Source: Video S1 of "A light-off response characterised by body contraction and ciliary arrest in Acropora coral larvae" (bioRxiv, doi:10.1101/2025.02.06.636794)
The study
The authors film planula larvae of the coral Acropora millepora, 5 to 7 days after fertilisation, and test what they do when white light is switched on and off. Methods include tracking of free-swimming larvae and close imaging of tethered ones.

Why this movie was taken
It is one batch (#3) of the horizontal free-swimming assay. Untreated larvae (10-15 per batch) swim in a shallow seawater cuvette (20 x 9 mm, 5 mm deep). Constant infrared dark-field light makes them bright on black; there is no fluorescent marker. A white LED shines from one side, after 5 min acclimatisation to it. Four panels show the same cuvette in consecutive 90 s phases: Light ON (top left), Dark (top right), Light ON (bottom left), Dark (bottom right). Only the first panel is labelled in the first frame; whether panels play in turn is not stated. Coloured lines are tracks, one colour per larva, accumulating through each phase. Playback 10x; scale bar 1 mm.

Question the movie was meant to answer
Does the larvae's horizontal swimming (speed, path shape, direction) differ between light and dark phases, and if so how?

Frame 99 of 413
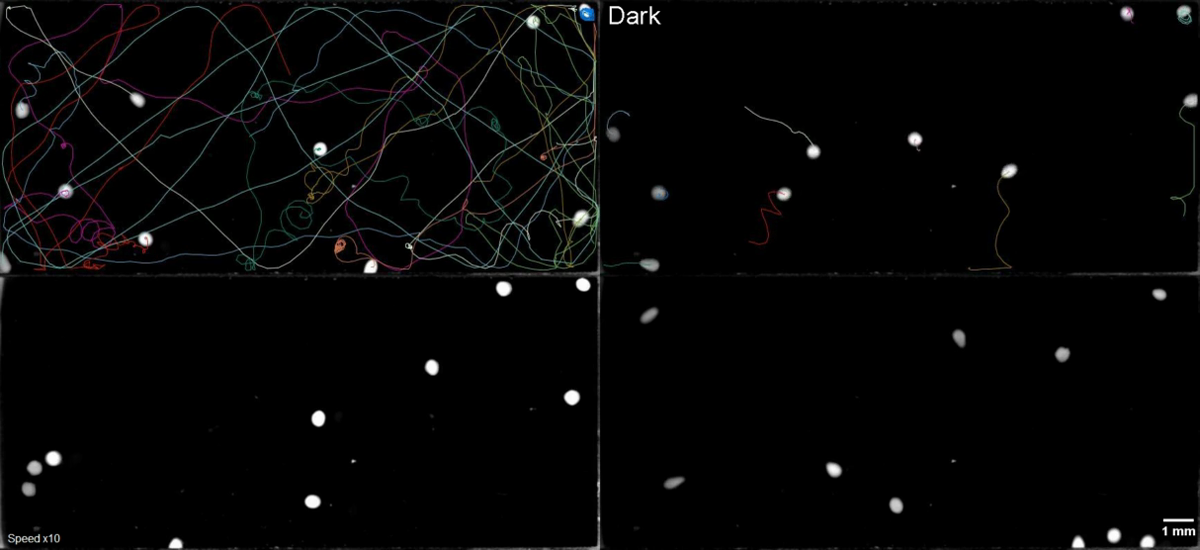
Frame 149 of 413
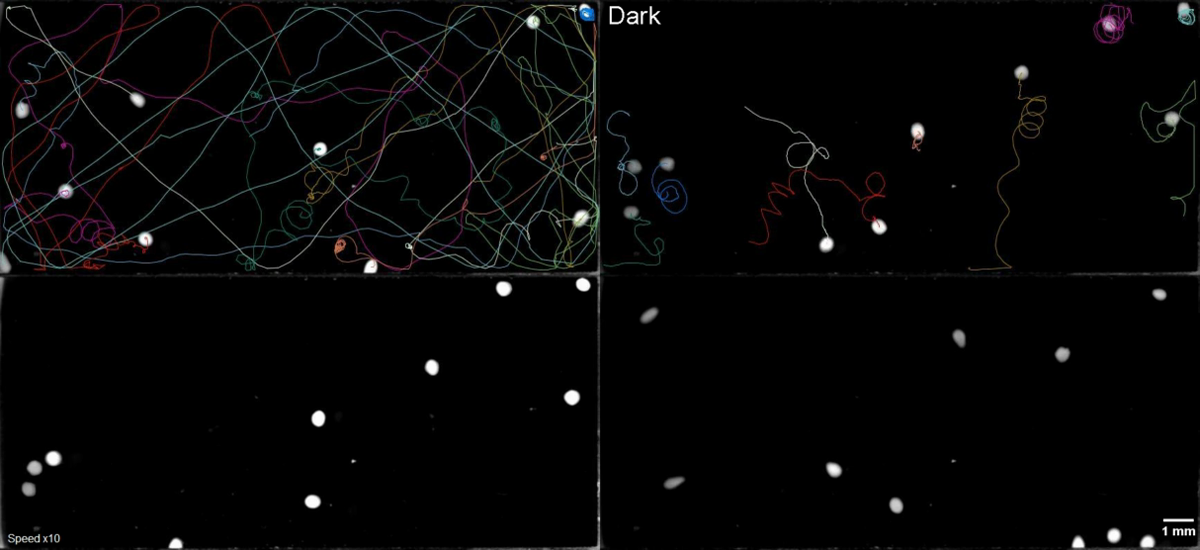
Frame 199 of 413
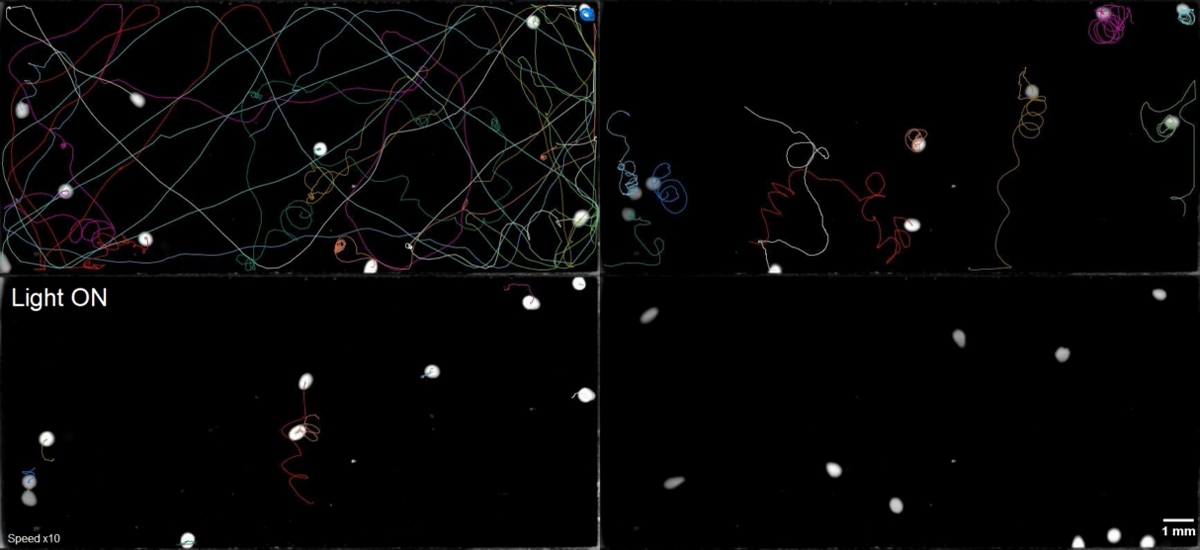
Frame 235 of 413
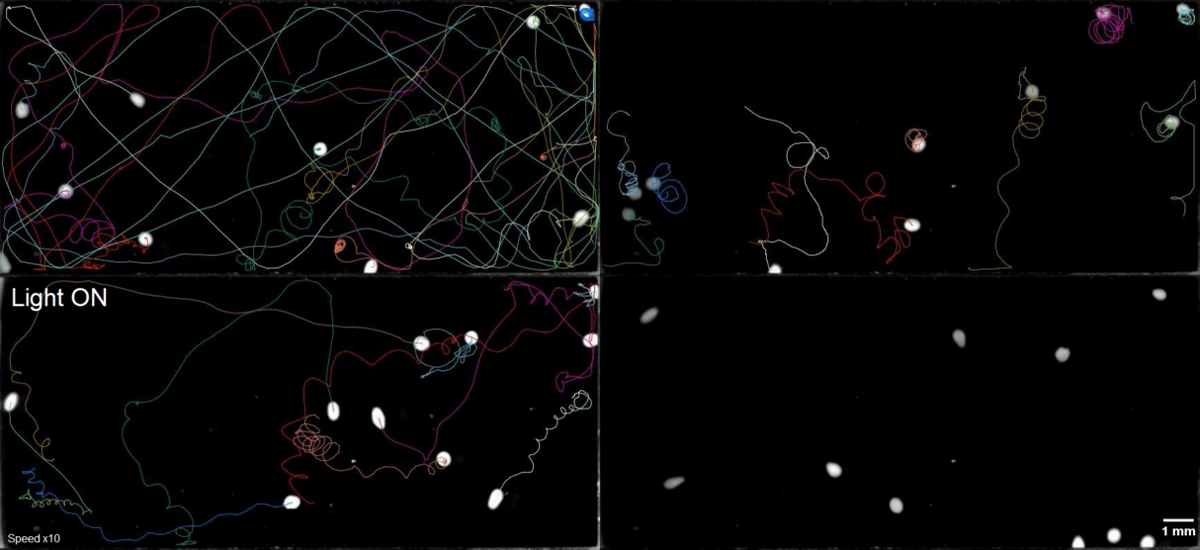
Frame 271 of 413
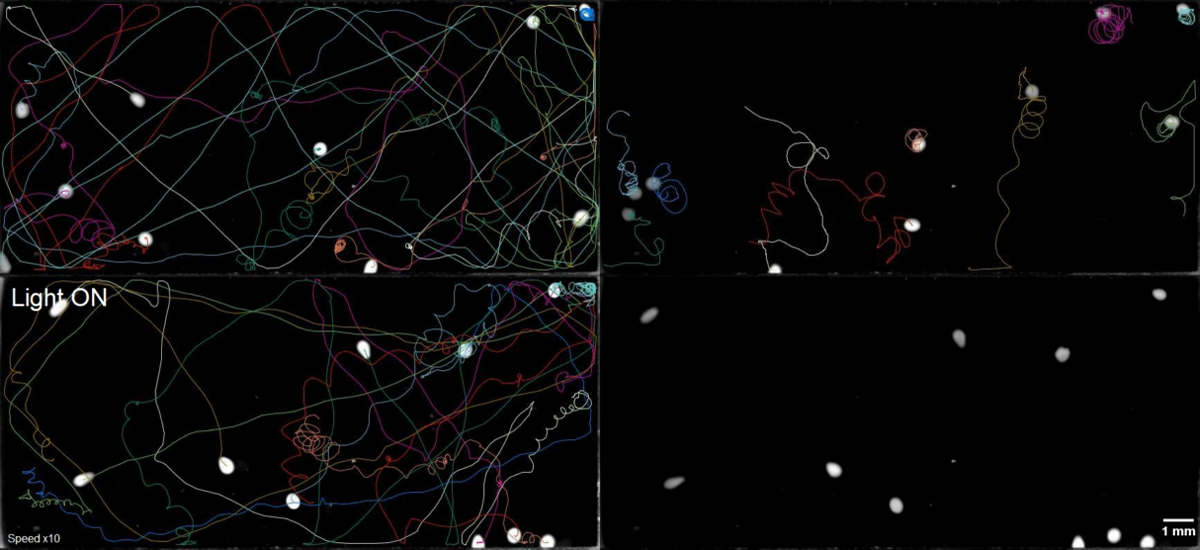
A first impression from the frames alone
Slowing in the dark and recovery in the light look like the same path sequence run in opposite directions. Seen: after light loss several larvae go from wavy run to coils to creeping. After light returns several go from coils to scalloped or cusped waves to straighter runs. The loops are of similar size, roughly 0.7-1 mm, in different larvae. Known: coral planulae generally swim on helices while rotating. Inference: light may tune one continuous parameter, such as helix pitch set by the ratio of forward speed to turning, or the tilt of the helix axis, rather than switch between separate behaviours. If a single variable accounts for runs, waves, cusps and coils, the distinct path types may not need distinct steering programmes.

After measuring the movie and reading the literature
Coral larvae: one setting does not explain coiling
A few coral larvae coil before stopping in the dark and uncoil before swimming off in the light, but most do not follow that order, larvae also coil in steady light, and in at least one larva speed more than doubled without its coils opening, so one light-tuned setting is unlikely to explain all the paths.

Acropora larvae slow down when white light goes off and speed up when it returns. The first reader saw a tidy order: wavy run, coil, creep in the dark, and the reverse in the light, as if light turned one knob. I tracked all four phases again from the pixels.

Slowing and recovery are solid and are the paper's own result. The two example larvae are as described, but they are the cleanest cases. Only 1 of 10 larvae shows the whole order in the first dark phase, and 3 of 10 coil before creeping. About 3 of 10 show the light order. Coiling is not a mark of darkness: coil windows were at least as common in light, and one larva wound 15 turns in about 48 s of steady light. Loop sizes vary several-fold.

Does one knob suffice? The best test, paired top and side views, cannot be run on this movie. I instead scored every clean open-water bout: 16 bouts from 47 tracks. Speed and openness both changed in 9, which does not help me. They were only weakly linked (rho 0.32, interval -0.06 to 0.66), far from the 0.95 of a simulated locked model. The clearest single case is one larva in the second light phase that more than doubled its speed with its loops still closed, an outcome the locked simulation never gave. Another opened its loops in the dark at nearly constant period. My scoring of 'openness only' bouts does not discriminate, because the locked simulation often produced it too.

So strict locking is unlikely, but a partial link is not excluded. What survives of the first idea is narrow: in two larvae, loops pass smoothly through cusps to waves within one bout. Whether this is tilt or pitch is untested. One larva's apparent length grew while its width barely changed, which hints at tilt, but the pooled shape test was inconclusive. In the side-view movie one dark-phase larva stacked flattened loops in open water, so coils are not always circles on a surface.

My account, at about even odds, is two quantities: drive, lowered by darkness, and tilt or pitch, which varies in either phase. The one-second frames barely resolve the fastest loops.

The paper mentions small loops, spinning and helical tracks, but I found no loop geometry or order in what I read. Helical swimming, on-the-spot spiralling and a theory linking straight, helical and circular paths by one angle are in print. This is a modest new case of a known kind.

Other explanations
A. One light-set variable (pitch or tilt), the first reader's idea. For: smooth opening through cusps in two bouts (cyan, white); speed and openness change together in 9 of 16 bouts and rise together strongly in the red larva (rho 0.92, 10 cycles). Against: salmon larva; rho far below a locked model; coils opening in the dark; a light-phase larva winding 15 turns in about 48 s. About 17%.

B. Separate steering programmes switched by light. For: abrupt circle-to-loop and loop-to-stop changes. Against: smooth opening in two bouts; coil windows are not commoner in the dark (L1 0.30, L2 0.25, D1 0.15, D2 0.07). About 15%.

C. Circling or probing at the floor or surface, no helix. For: the paper describes bottom probing; slow large circles fit. Against: the one S7 coil examined is well above the bottom with flattened side-view loops. Depth in the main movie is unknown. About 15%, likely contributing to slow circles.

D. Tracking artefact. Against: overlay tracks are smooth, my separate centroids lie on them, bodies are seen going round the loops. About 3%. Sampling at 1 Hz does distort the 2 s loops.

Body rounding and ciliary arrest, reported by the paper, contribute to creep under any of these.

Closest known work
Nearest: PMC13245902 (opened), the published version of the source: same dark loops and slowing; no loop geometry or order. Left as new: per-cycle geometry, coils in steady light, and one larva speeding up without opening its loops.
PMC7572417 (opened): Acropora tenuis swims helically and slows about 10 s after dimming; passages read measure speed, not helix geometry.
PMC7054338 (opened): A. palmata 'spiral' rotation with little displacement, either sense, in 12% of controls and more under leachate; same kind of motion, chemical cause.
PMC8187229 (opened): simulated multi-ciliated swimmers; one opening angle links straight, helical and circular paths. Theory behind the single-variable idea; no light, no coral.
PMC13499137 (opened): Nematostella larvae, helical swimming and gait control; no matching light sequence in passages read.
PMC8531007 (abstract only): 3D helices in Tetrahymena.
PMC11588070 (abstract only): Euglena switches between two light-dependent beating states, analogue of rival B.

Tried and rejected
Sliding harmonic fits (14 s window): unstable, periods pinned at the grid edge. Principal components: simulated one-parameter and independent tracks gave the same PC1 (0.51-0.56; real 0.52), so no use. Within-larva log-scatter (period 0.44, width 0.52; simulated one-parameter 0.05-0.08, independent 0.25): inflated by misdetected cycles and walls, weak support. Pooled width-on-length slope (0.03, 0.03, -0.17, 0.14; low correlation): inconclusive on tilt. Bout classes: 'openness only' does not separate models. My first claim of a full double dissociation was narrowed after that test. Projected speed also changes with tilt, so it is an imperfect proxy. Light-phase tracks are broken by fast swimming and crossings; one identity swap was corrected using overlay colour. Winding sense is mixed, not interpreted.

